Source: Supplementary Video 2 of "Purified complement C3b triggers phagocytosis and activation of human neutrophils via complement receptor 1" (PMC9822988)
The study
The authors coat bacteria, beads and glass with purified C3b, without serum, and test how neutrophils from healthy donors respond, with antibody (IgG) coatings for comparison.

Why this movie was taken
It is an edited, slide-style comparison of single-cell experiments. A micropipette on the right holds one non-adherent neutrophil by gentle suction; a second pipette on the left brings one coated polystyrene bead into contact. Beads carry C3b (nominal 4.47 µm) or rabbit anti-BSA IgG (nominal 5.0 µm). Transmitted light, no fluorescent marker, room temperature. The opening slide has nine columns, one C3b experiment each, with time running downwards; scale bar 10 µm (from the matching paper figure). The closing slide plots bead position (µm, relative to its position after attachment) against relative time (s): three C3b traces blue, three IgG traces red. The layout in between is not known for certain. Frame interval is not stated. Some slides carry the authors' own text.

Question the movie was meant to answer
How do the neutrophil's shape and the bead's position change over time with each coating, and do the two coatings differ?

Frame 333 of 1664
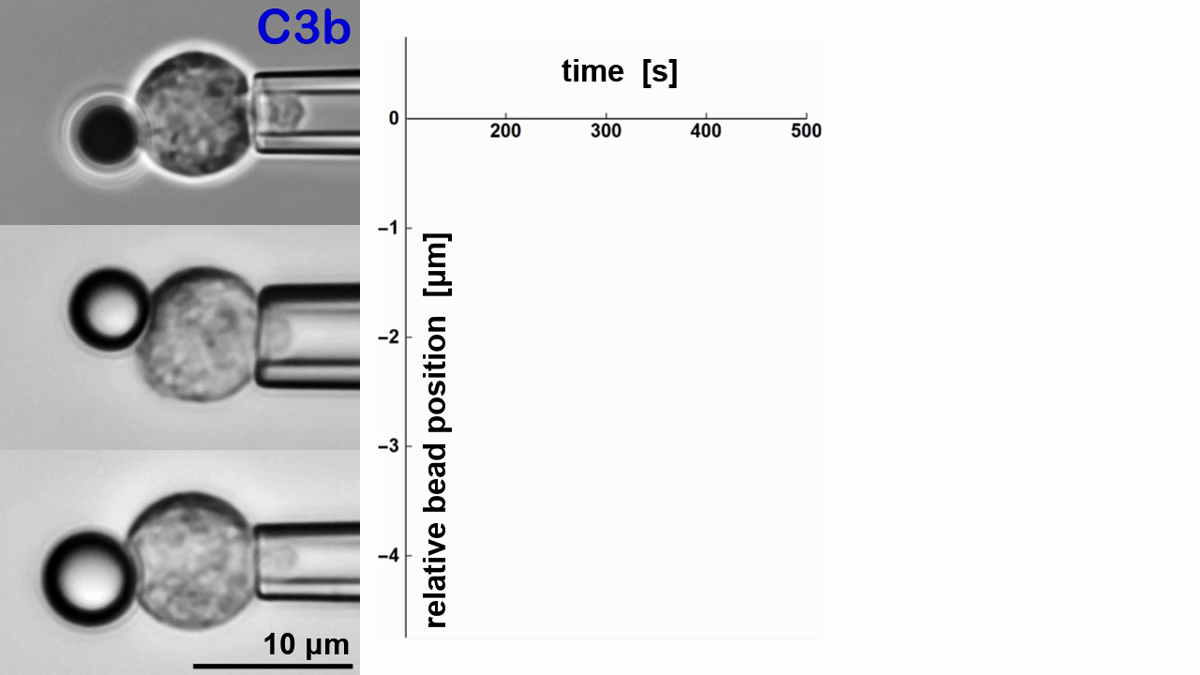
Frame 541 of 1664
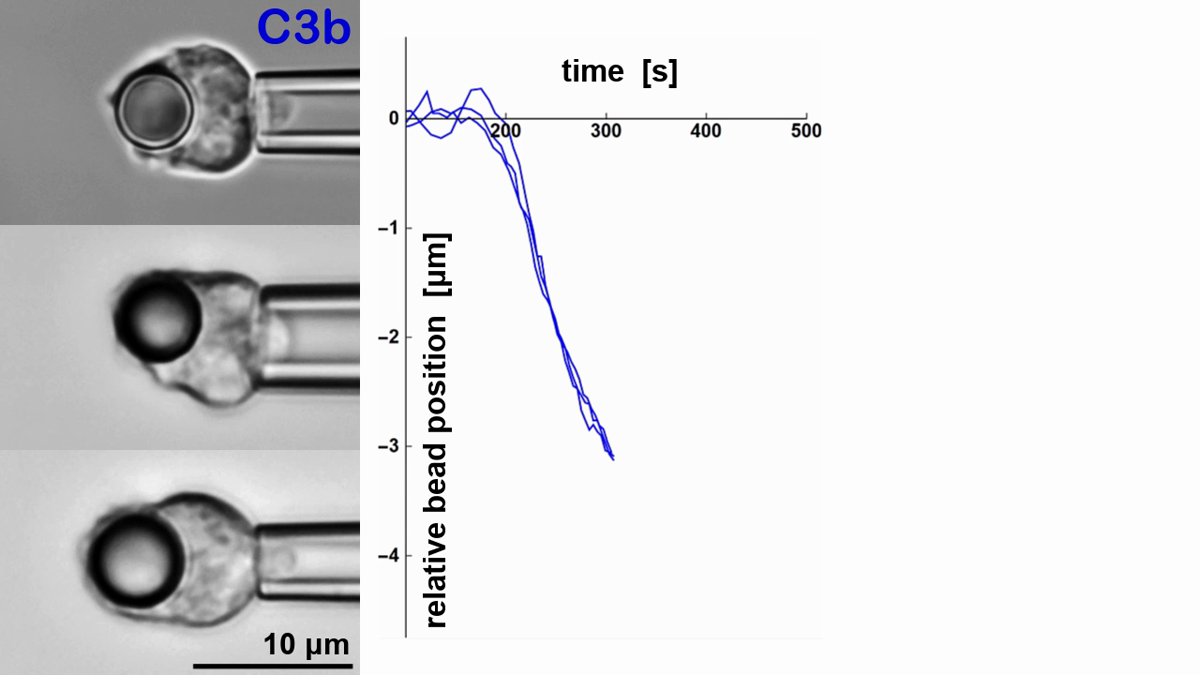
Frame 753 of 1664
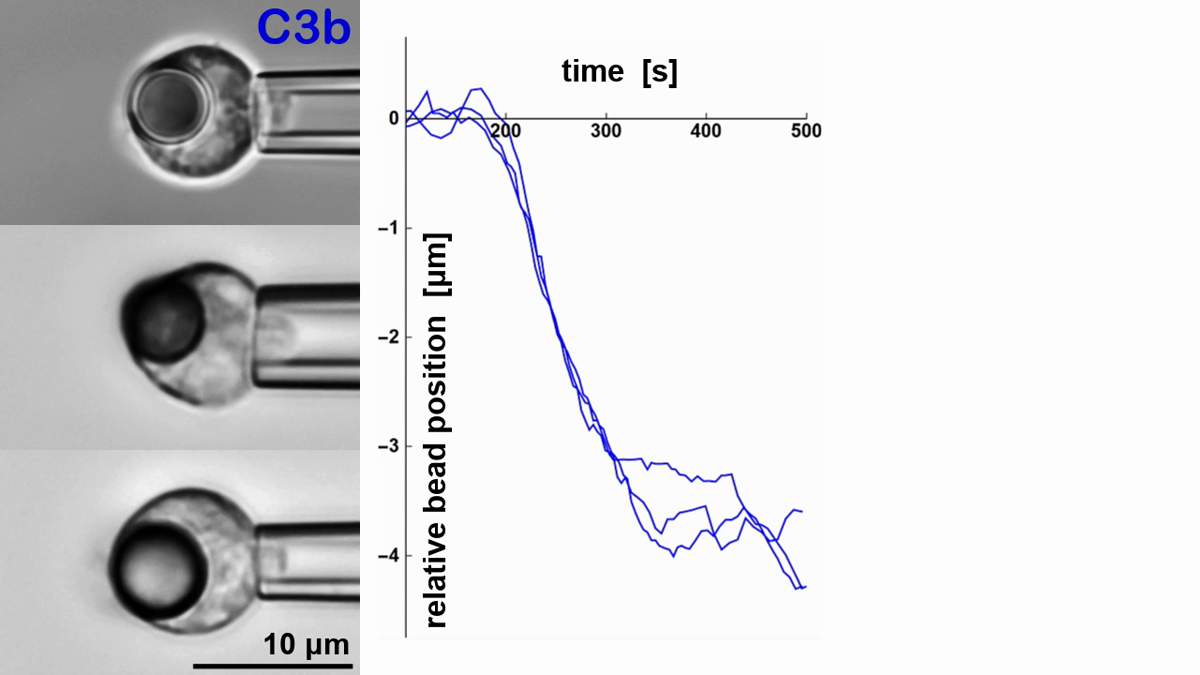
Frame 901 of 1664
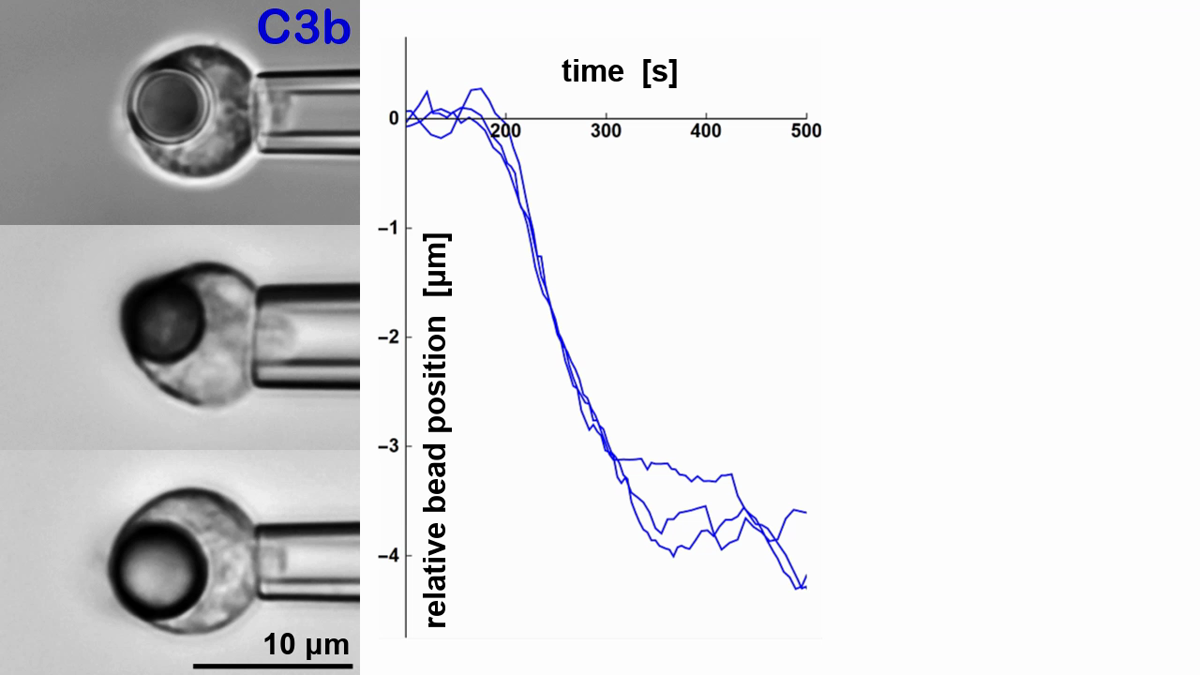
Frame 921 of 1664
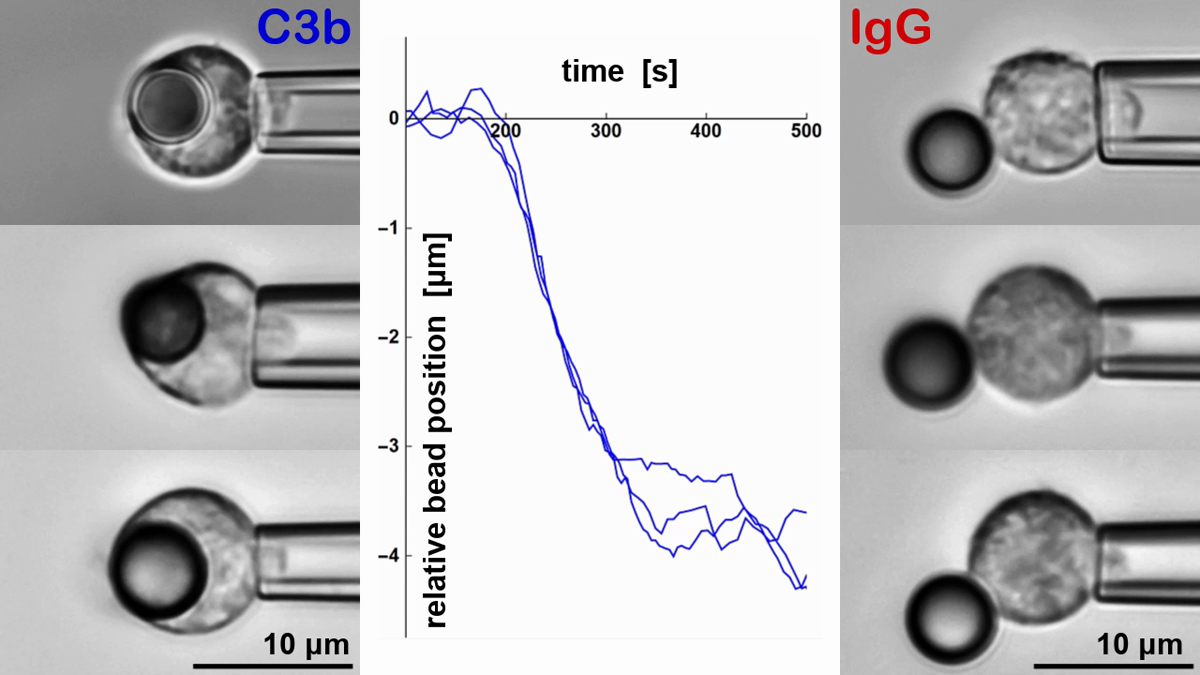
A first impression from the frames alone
C3b traces stay tightly bundled to about -3.1 µm, then diverge abruptly. Seen: the three C3b traces nearly coincide until about 305-310 s (frame 541). Within about 30 s they fan out into a stall near -3.1 µm and descents toward -3.6 to -4.0 µm. Time alignment can force agreement at one point, but not over roughly a minute of descent. Inference: a reproducible pulling regime probably ends at a similar bead depth, about two-thirds of a bead diameter, and each cell's own mechanics then take over. The switch could be cup closure, loss of rim protrusion or the bead meeting stiffer contents such as the nucleus. Two IgG traces begin to separate at a similar depth, but the third leaves earlier, near -2.6 µm.

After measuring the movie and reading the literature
Three bead paths part when one cell pauses
Three selected human neutrophils pulled C3b-coated beads inward at nearly the same rate, and their plotted paths then spread mainly because one of the three paused near 3.1 µm while the other two carried on to 3.8-4.0 µm, so a shared depth switch is not shown.

A neutrophil held on a pipette wraps a C3b-coated bead and draws it in. The first reader saw three bead traces coincide to about -3.1 µm and then fan out, and proposed that a reproducible pulling regime ends at a common depth.

The tests the common-depth claim needs cannot be run here: unaligned trajectories from many cells, a closure label, and two bead sizes. Nothing below identifies a mechanism.

What is seen: the traces lie within about 0.03-0.26 µm from 220 to 310 s, then spread to 0.71 µm by 340-360 s. Tracking the beads themselves reproduces this, so it is not a drawing error. All 3 of 3 C3b cells pull at similar rates, 26.2-29.5 nm/s.

I first suspected time alignment. The assay's earlier papers align traces for best overlap, and these traces start at different relative times. But re-aligning the tracked beads at -0.5 or -1 µm keeps the range at 0.04-0.26 µm for the next minute. Alignment is therefore not the main cause; the first reader was right on that. It does affect where the traces seem to part. These are three traces chosen as typical, and their rates sit near the mean of a wide population. Simulated random trios match this well in 6-30% of cases, depending on criterion, so selection is plausible and unproved.

The common ending depth is not shown. Only 1 of 3 C3b cells, the bottom panel, stops near -3.1 µm. The other 2 of 3 continue to about -3.8 and -4.0 µm and stay within pre-pull-in scatter of each other. The stalled bead later moves on, and all three agree within 0.09 µm at 440-470 s. Among IgG traces, 1 of 3 pauses at about -2.55 µm. Against my reading, about 3 of 6 traces by eye do slow near -3.0 to -3.2 µm, and the C3b traces cross tightly there. A weak depth preference stays open.

Cup closure is a doubtful trigger: in the 1 captioned cell, the after-closure caption matches about 256 s, some 50 s earlier, though captions are editorial. The paused cell keeps a small membrane tip beyond its bead; late closure there is inference.

Fig 3E prints these traces and the authors cite cell-to-cell variability. Pull-in followed by a rounding phase is already described in PMC4466529. What remains is one pausing cell.

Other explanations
1. Common depth switch at about -3.1 µm. About 0.12. For: C3b crossing near -3.05 µm; about 3 of 6 traces slow there. Against: 2 of 3 C3b beads do not stop there; 1 of 3 IgG pauses at -2.55 µm. Decisive test, not possible here: all individual trajectories and two bead sizes.

2. Cup closure as the switch. About 0.07. In 1 of 1 captioned cells, 'After cup closure' is fading in at an image matching main frame 490, about 256 s and about -2 µm, some 50 s before the fan; caption timing is editorial. Possible sign for it: the paused cell keeps a small membrane tip beyond its bead at frames 541-616. Closure is not labelled, so untested.

3. Nucleus or stiff contents. Untested; no nuclear signal.

4. Alignment artefact alone. About 0.1. For: traces start at different relative times; earlier papers with this assay align for best overlap. Against: the bundle largely survives re-alignment and slopes are similar.

5. Pipette-pressure or far-edge effect. About 0.1. Operators raise pressure during uptake. Against: the pause is also in raw bead x-position.

6. Plotting error. About 0.02; tracking reproduces the curves.

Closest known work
Nearest: PMC4466529 (opened by passages). Same assay; target trajectories 'aligned for best overlap' in pull-in; phases named push-out, pull-in, then cell-rounding; three examples said to show typical variability. Differs: serum-treated fungal targets with push-out. Left as new: only that, in these three C3b cells, one pauses near -3.1 µm; no mechanism.
PMC3551912 (opened by passages): zymosan traces aligned for maximum overlap in inward movement; different target.
PMC3029235 (opened by passages): antibody-bead traces and model; cortical tension and rounding drive inward motion, about 33 nm/s. No parting depth in the passages read.
PMC2991294 (opened by passages): zipper model, cup variability, mention of stalled cups; fibroblasts, different measure.
PMC9822988: the source.

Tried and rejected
My first reading, that alignment makes the bundle, was weakened by re-alignment and is withdrawn as the main cause. First circle tracker failed, second worked. IgG tracking used x only and one circle was off at frame 1138, so not used for depths. Automatic trace separation failed for C3b and was incomplete for IgG. A matching script gave no output, rerun as checks. The plateau simulation in a check uses assumed depths and is not evidence. Tracking is to about 1 px (0.06 µm) with a fixed pipette-mouth reference, so small ranges are near the limit. Searches found no reported parting depth, openly licensed papers only.

